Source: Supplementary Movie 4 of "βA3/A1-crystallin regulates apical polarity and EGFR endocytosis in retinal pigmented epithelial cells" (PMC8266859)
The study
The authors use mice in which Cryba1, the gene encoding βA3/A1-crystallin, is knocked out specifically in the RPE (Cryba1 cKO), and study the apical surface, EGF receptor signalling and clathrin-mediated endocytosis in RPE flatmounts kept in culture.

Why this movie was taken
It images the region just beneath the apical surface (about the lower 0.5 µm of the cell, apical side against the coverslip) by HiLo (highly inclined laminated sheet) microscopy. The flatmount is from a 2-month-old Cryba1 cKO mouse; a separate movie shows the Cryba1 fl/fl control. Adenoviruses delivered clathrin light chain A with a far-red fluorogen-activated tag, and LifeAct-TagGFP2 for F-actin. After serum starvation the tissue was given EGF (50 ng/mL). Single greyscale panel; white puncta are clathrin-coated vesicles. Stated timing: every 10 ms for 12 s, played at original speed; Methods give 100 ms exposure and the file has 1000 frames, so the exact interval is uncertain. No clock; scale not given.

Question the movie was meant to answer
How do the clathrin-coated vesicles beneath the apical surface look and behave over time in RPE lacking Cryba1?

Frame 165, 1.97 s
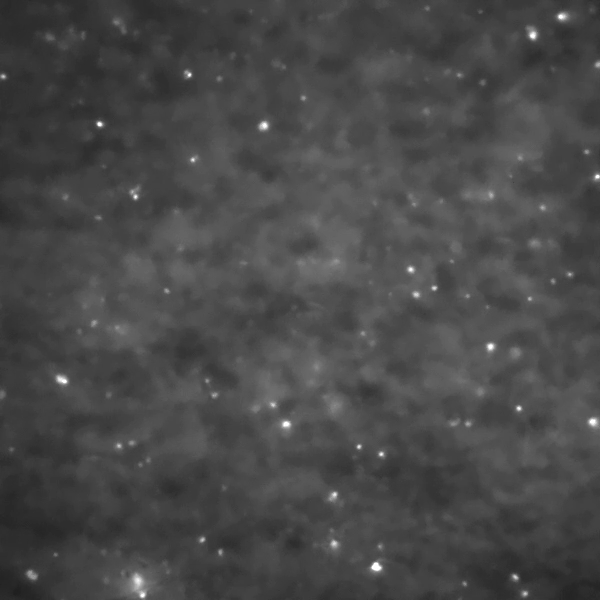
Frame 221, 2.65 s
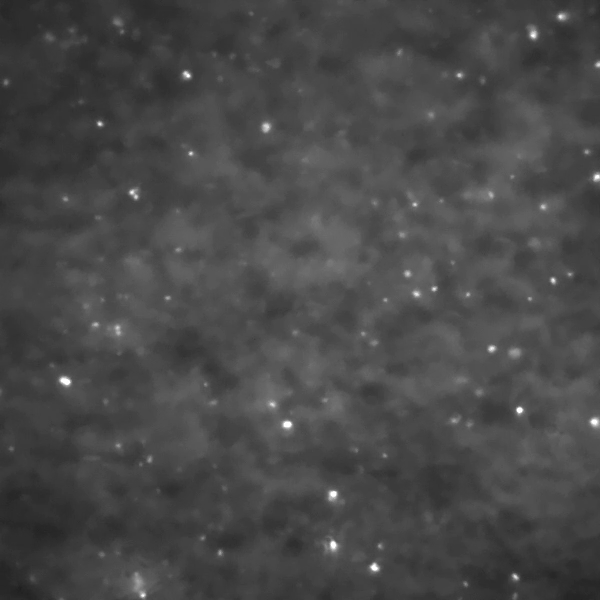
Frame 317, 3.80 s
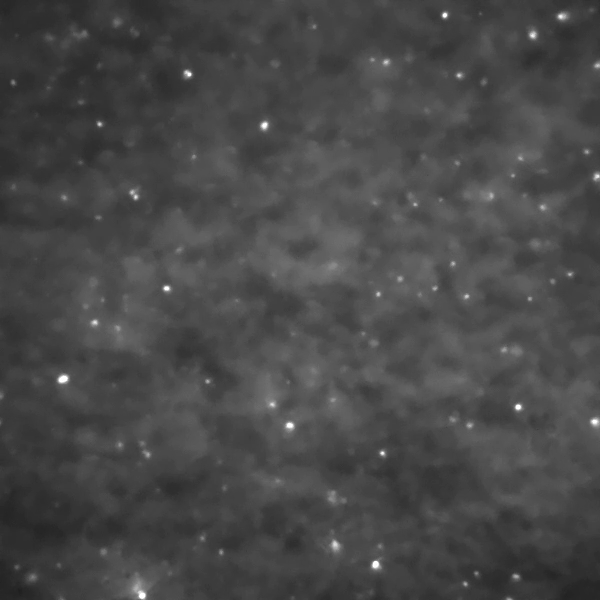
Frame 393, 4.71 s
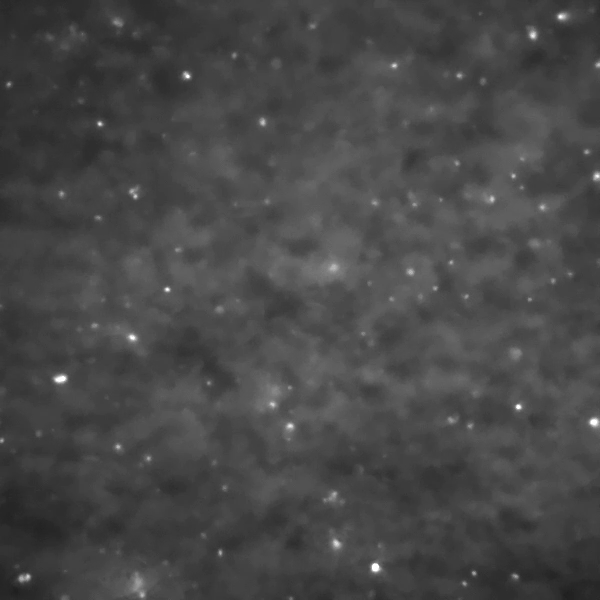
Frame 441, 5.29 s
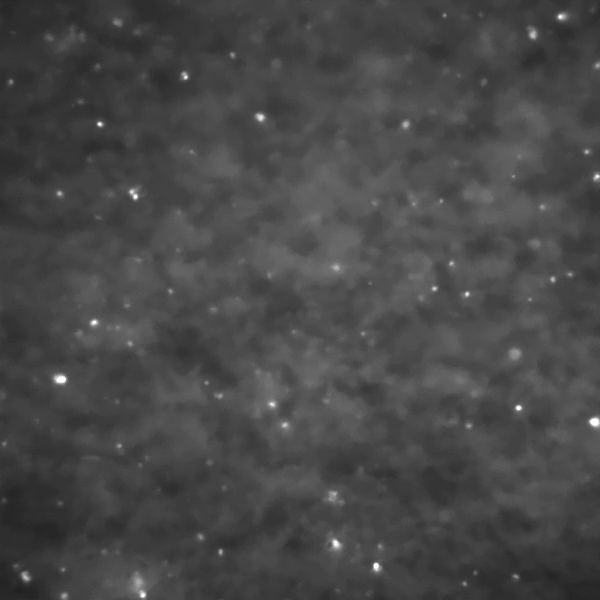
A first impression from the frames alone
A compact carrier repeatedly visits, and appears to circle, one standing round body. Seen: from about 1.4 to 4.1 s a bright coat near the broad body dims and shifts toward it until the two nearly touch, then is lost. From about 7.2 to 11 s a compact coat appears over or beside the same body, moves to its left side, then its upper side, then its right side, without merging. The body itself is hard to see from about 6.4 to 8.2 s and is obvious again from 8.5 s, when the coat sits beside it. The notes treat the body only as a separable neighbour. Inference: this could be repeated docking of a clathrin carrier on an endosome, or a clathrin-bearing domain moving around a vacuole's rim and leaving focus. The first and second visitors may be different carriers.

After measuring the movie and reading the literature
A clathrin spot briefly moves with a neighbour
In one retinal pigment cell movie, one small bright clathrin spot lingered beside a rounder, blurrier body, swung part of the way round it and, during one of its close phases, moved partly in step with it before leaving; it did not circle it, and whether the two were physically linked is untested.

What cannot be tested comes first: there is no membrane marker, no cargo and no second depth, so neither a tether nor an endosome can be shown. Everything below concerns one pair in one movie.

A broad, round clathrin-positive body stands to the right of centre, and compact coats come up to it twice. I fitted the body and the nearest coat through the movie. The field is stable to about 0.1 px and focus does not shift.

The first coat sits about 23 px to the left, moves in to 11-13 px, flickers and fades, always on one side. The second appears at the upper-left edge while the body is dim and displaced, stays 7-17 px away for about 316 frames, swings to the left, then back over the top to the upper right, and leaves. The sweep is 118 degrees, out and back. It is not circling. A faint third coat lies between the two visits' positions, so 'one carrier returning' is not shown.

The closeness alone means little. Mobile coats are no commoner around 25 hazy bodies than around random points, and long dwells are about as frequent at random points. A free walk stays that close in 31% of simulations, though with the same gap and sweep in only 1.4%. One of 25 bodies here and none of 36 in the control movie has a long dwell with a wide sweep.

The motion says more. In one of two close phases tested, frames 721-883, small displacements are correlated: 0.45 at 6 frames and 0.59 at 20, above the time-shifted null. Masking the coat leaves this unchanged, and a simulated fixed body does not reproduce it. It fades as the coat departs. None of 47 other spots follows the coat like this, and none of 1081 spot pairs reaches both values.

Against it: in the earlier phase, equally close, there is no co-motion; a cruder tracker gave 0.22 and 0.08; the effect is mostly along one axis; and the window was chosen after the fact. Brief soft coupling is the leading reading at about 45%. Chance and a shared patch of cytoplasm remain.

The body may be an endosome with clathrin or simply an out-of-focus coat: its light is similar to a coat's and it shows no ring. It recovers its light after the second coat appears, which argues against budding.

The paper uses HiLo only for vesicle speed and number. Docking and release at endosomes is established with better markers elsewhere. This is one tentative example of a known kind.

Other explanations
1. Chance neighbour in random or confined motion (about 30%). For: long dwells near bodies (0.08 per body) match random points (0.067). Mobile coats are not enriched around hazy bodies (p=0.42). A block-resampled free walk stays within 17.5 px in 31% of runs. Against: staying, never overlapping and sweeping at least 99 deg together occur in 1.4%, and the co-motion. Chance is enough for the proximity and arc, not easily for the co-motion.
2. Shared local medium: both sit in one patch of cytoplasm or cortex that jiggles (about 20%). For: no link is visible at 12-14 px; one spot 56-60 px away correlates a little with the body at lag 20 (0.41, null 95th 0.35). Against: two features about 30 px away do not move with the pair. Nothing closer could be tracked; the one at (492,349) had too noisy a fit to count.
3. Body is the defocused image of the same coat: rejected. Both are present at once, with separate positions and brightness.
4. Body is a different, defocused clathrin object rather than a round organelle (about 50% as to identity; compatible with readings 1, 2 and the best one). Its integrated light (5500-7200) is similar to that of a coat (about 3200-5900) and its profile has no ring.
5. Coat budded from the body at frames 531-590 (about 5%). The body dims and looks two-lobed then, but later regains 6250-10800 units, so no light was lost.
6. Fit cross-talk or stage jitter: rejected. The simulation does give x 0.51 at lag 20, but with a body movement of only 0.13 px against 1.48 px measured.
7. The coat pushes the body aside at frames 500-690: not supported. The body moves before the coat is bright, correlations then are null, and other hazy bodies show apparent excursions of 6-8 px.

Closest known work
Nearest: PMC9359993 (opened, matching passages): Rab5 and Rab11 vesicles dock on, stay at and leave sorting endosomes by kiss-and-run, including two vesicles docking serially at one site, in worm gut and HeLa cells. Same: arrive, linger, leave. Differs: membrane markers, tracked cargo and perturbation of the tether; not clathrin, not RPE. What is left as new here is small: one unmarked pair, a clathrin label, RPE tissue, and a stretch of co-motion without overlap.
PMC6062606 (opened, passages): clathrin is recruited to endosomes with HRS in waves after EGF. Same: clathrin-positive endosomes after EGF. Differs: recruitment to the endosome's own microdomains, not a separate coat visiting.
PMC3759922 (opened, passages): warns that coincidental closeness is not interaction and uses trajectory correlation, applied to nanomedicines in RPE cells among others. Same: the logic of the co-motion test. Differs: two colours, different objects.
PMC9337851 (abstract only): clathrin vesicles can form on various intracellular membranes.
PMC8316374 (abstract only): SNX19 tethers endolysosomes to the ER and reduces their motility.
Searches for 'gyrating clathrin' gave no paper to test; that resemblance is only a lead.

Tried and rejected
Orbiting: the angle range is 118 deg, out and back.
Enrichment of mobile coats at hazy bodies: none, p=0.42.
Dwell and sweep base rate: 1 of 25 bodies, 0.003 per random point for a sweep of 90 deg or more (about 0.08 expected in 25), so suggestive only and post hoc; with a dwell of at least 300 frames 0 of 25 (the coarse tracker splits this visit).
Budding, by integrated light: no loss.
Pushing of the body: no correlated motion in frames 591-719.
Co-motion in visit 1 was tested only at long range (frames 101-289: -0.13 and -0.06); its close phase is too faint and gapped to test.
Cruder-tracker check of the co-motion: 0.22 and 0.08, against the reading.
Cross-talk by simulation and masking: rejected.
A check returned nothing and a check failed on an array-shape error; both were rerun in smaller or corrected form. In a check at most 170 of 283 candidate spots were tried and only 47 passed the fit filter.
In a check the whole-window correlation was NaN because of fit gaps; it was redone in a check.

